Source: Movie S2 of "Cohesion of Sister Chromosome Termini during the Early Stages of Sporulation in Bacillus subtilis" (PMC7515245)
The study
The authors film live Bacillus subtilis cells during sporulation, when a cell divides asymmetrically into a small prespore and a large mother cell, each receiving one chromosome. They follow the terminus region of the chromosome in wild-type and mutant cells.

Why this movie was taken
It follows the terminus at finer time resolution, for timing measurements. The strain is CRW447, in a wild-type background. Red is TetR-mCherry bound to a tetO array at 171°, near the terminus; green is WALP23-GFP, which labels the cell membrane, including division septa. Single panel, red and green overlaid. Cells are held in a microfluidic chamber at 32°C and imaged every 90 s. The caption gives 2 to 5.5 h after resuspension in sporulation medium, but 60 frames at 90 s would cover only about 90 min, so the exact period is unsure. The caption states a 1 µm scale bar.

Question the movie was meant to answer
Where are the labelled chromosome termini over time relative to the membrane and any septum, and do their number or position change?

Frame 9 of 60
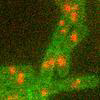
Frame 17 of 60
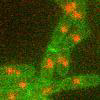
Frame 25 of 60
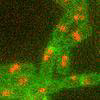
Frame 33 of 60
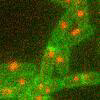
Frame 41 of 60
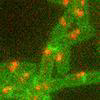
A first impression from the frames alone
Both sister termini line up along the cell axis and travel to the septum in tandem before one is lost. Seen: before frame 21 the two foci lie about a cell width from the WALP23-GFP band. In frames 24-27 they are one behind the other along the cell axis, with similar spacing, and both move toward the band. From frame 29 one compact focus is left. Established: SpoIIIE should pull only the prespore chromosome. Inference: the mother-cell copy may be dragged because the sisters are still linked at the terminus (catenation, an unresolved dimer or protein bridging), and the link may be released only at the end of transfer. Bulk nucleoid movement could also carry it. Only one cell shows this clearly.

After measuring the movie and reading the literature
Paired chromosome ends travel together to spore wall
When a bacterium pumps one of its two chromosomes into the future spore, the tail ends of both chromosomes move together to the dividing wall and then one disappears, which is the main result the source paper already reports, using this very cell.

Two limits come first. The cause cannot be tested here: no second mother-cell locus is followed, and no movie removes a candidate link. And the one coupling test I could run failed: frame-to-frame steps of the two foci are uncorrelated (r = -0.005, n=10), so only a shared net approach is shown.

A sporulating Bacillus cell divides near one pole and pumps most of one chromosome through the septum with SpoIIIE. The reader saw both labelled termini advance and one vanish. In the one cell tracked, the pixels agree. Between frames 18-22 and 26-28 the leading focus advanced 9.0 pixels and the trailing one 8.3 (single-frame choices give 5.8 to 12.0 and 6.3 to 10.7). The pair's distance to the septum fell from 12.7 to 6.1 to 3.9 pixels, with drift at most 0.3. From frame 29 a compact spot remains and red signal is about 29% lower for good. That is not a halving, the scale is display-adjusted, the two-focus fit is still often preferred, and the neighbour dips about 15% for a while, so loss of one copy is likely rather than proved. The neighbour also creeps the same way, more slowly, after frame 28. The foci do not newly line up in frames 24-27; they were roughly axial from frame 11.

An approach to a septum appears in 4 of 4 other SpoIIIE+ movies: S1 by measurement (18.5 to 8.6 pixels), S4, S5 and S6 by eye. It is absent in the 1 spoIIIE36 cell (13.5 to 16.0 pixels from frame 15 on; Fig S6).

Best explanation: SpoIIIE pulls the prespore chromosome and the still-linked sister follows. Dependence on SpoIIIE is shown, mainly by the paper's 10 of 10 mutant cells. The link is inferred; a bulk nucleoid shift stays at about 20%.

None of this is new. It is the title claim of the source paper. Fig 2A is this movie's kymogram and Fig S5 shows this same cell with a tandem cartoon. Figs S2 and S3 give nine more cells, Fig 4 the later release in spoIIGA. Catenation, dimers and bridging are models 2 to 4 of Fig 6, and the suggested spoIIIE36 control was done. 'Only one cell shows this' is answered by 10 cells at 3 min and 60 timed at 90 s. The nearest related paper opened, PMC7394560, reports MatP- and catenane-dependent pairing of sister ter regions in growing E. coli. What is left is a per-focus displacement in one cell, too noisy to say how stiff the link is.

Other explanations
1) Bulk shift of the mother-cell nucleoid, or following into vacated space without a specific link: about 20%. For: no other mother-cell locus is followed in the material examined; it too would need SpoIIIE; steps of the two foci are uncorrelated; the neighbour also creeps. Against: lasting close pairing in spoIIIE36 (paper), rapid onset at frame 23 here.
2) Dimers as the only link: under 3%; about 15% of growing cells against over 60 cells analysed (paper).
3) Unreplicated terminus: under 2%; qPCR and DnaN-GFP (paper).
4) Drift or focus artefact for the movement: about 1%. For the loss of one focus alone, separately from the cause, overlap or defocus about 10%: 29% fall, two-focus fit still often preferred.

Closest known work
PMC7515245 (source, opened): nearest known; same cell, same claim, same candidate links. Left as new: only the per-focus net displacement and its weak step correlation in one cell, no biological finding. PMC7394560 (opened at 'sister', 'paired', 'catenanes'): E. coli sister ter regions stay paired after replication through MatP, ZapB and catenanes until FtsK acts; same kind of pairing and translocase family, but vegetative, no asymmetric transport. PMC4423119 (opened at 'terminus'/'termini'): SpoIIIE channels, terminus-proximal reporter entering the forespore; no sister-terminus co-movement there. PMC6593407 and PMC7780723 (opened at the same kind of words): nothing on it in the passages returned. PMC8934667 (not opened): Topo IV links in E. coli. Bogush 2007 (not opened; as described by the source): one terminus focus, SpoIIIE-dependent.

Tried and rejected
Fit scripts failed on bounds, rerun as a check. More alignment at 24-27: not found. Halving of signal at 29-30: not found (-29%). Step-by-step coupling: not found. Two-focus fit preference as a test for loss of a focus: does not discriminate. S1 and S3 measures use the brightest red in a hand-set box and do not resolve the pair; S1 frames 36-39 are blurred in red.

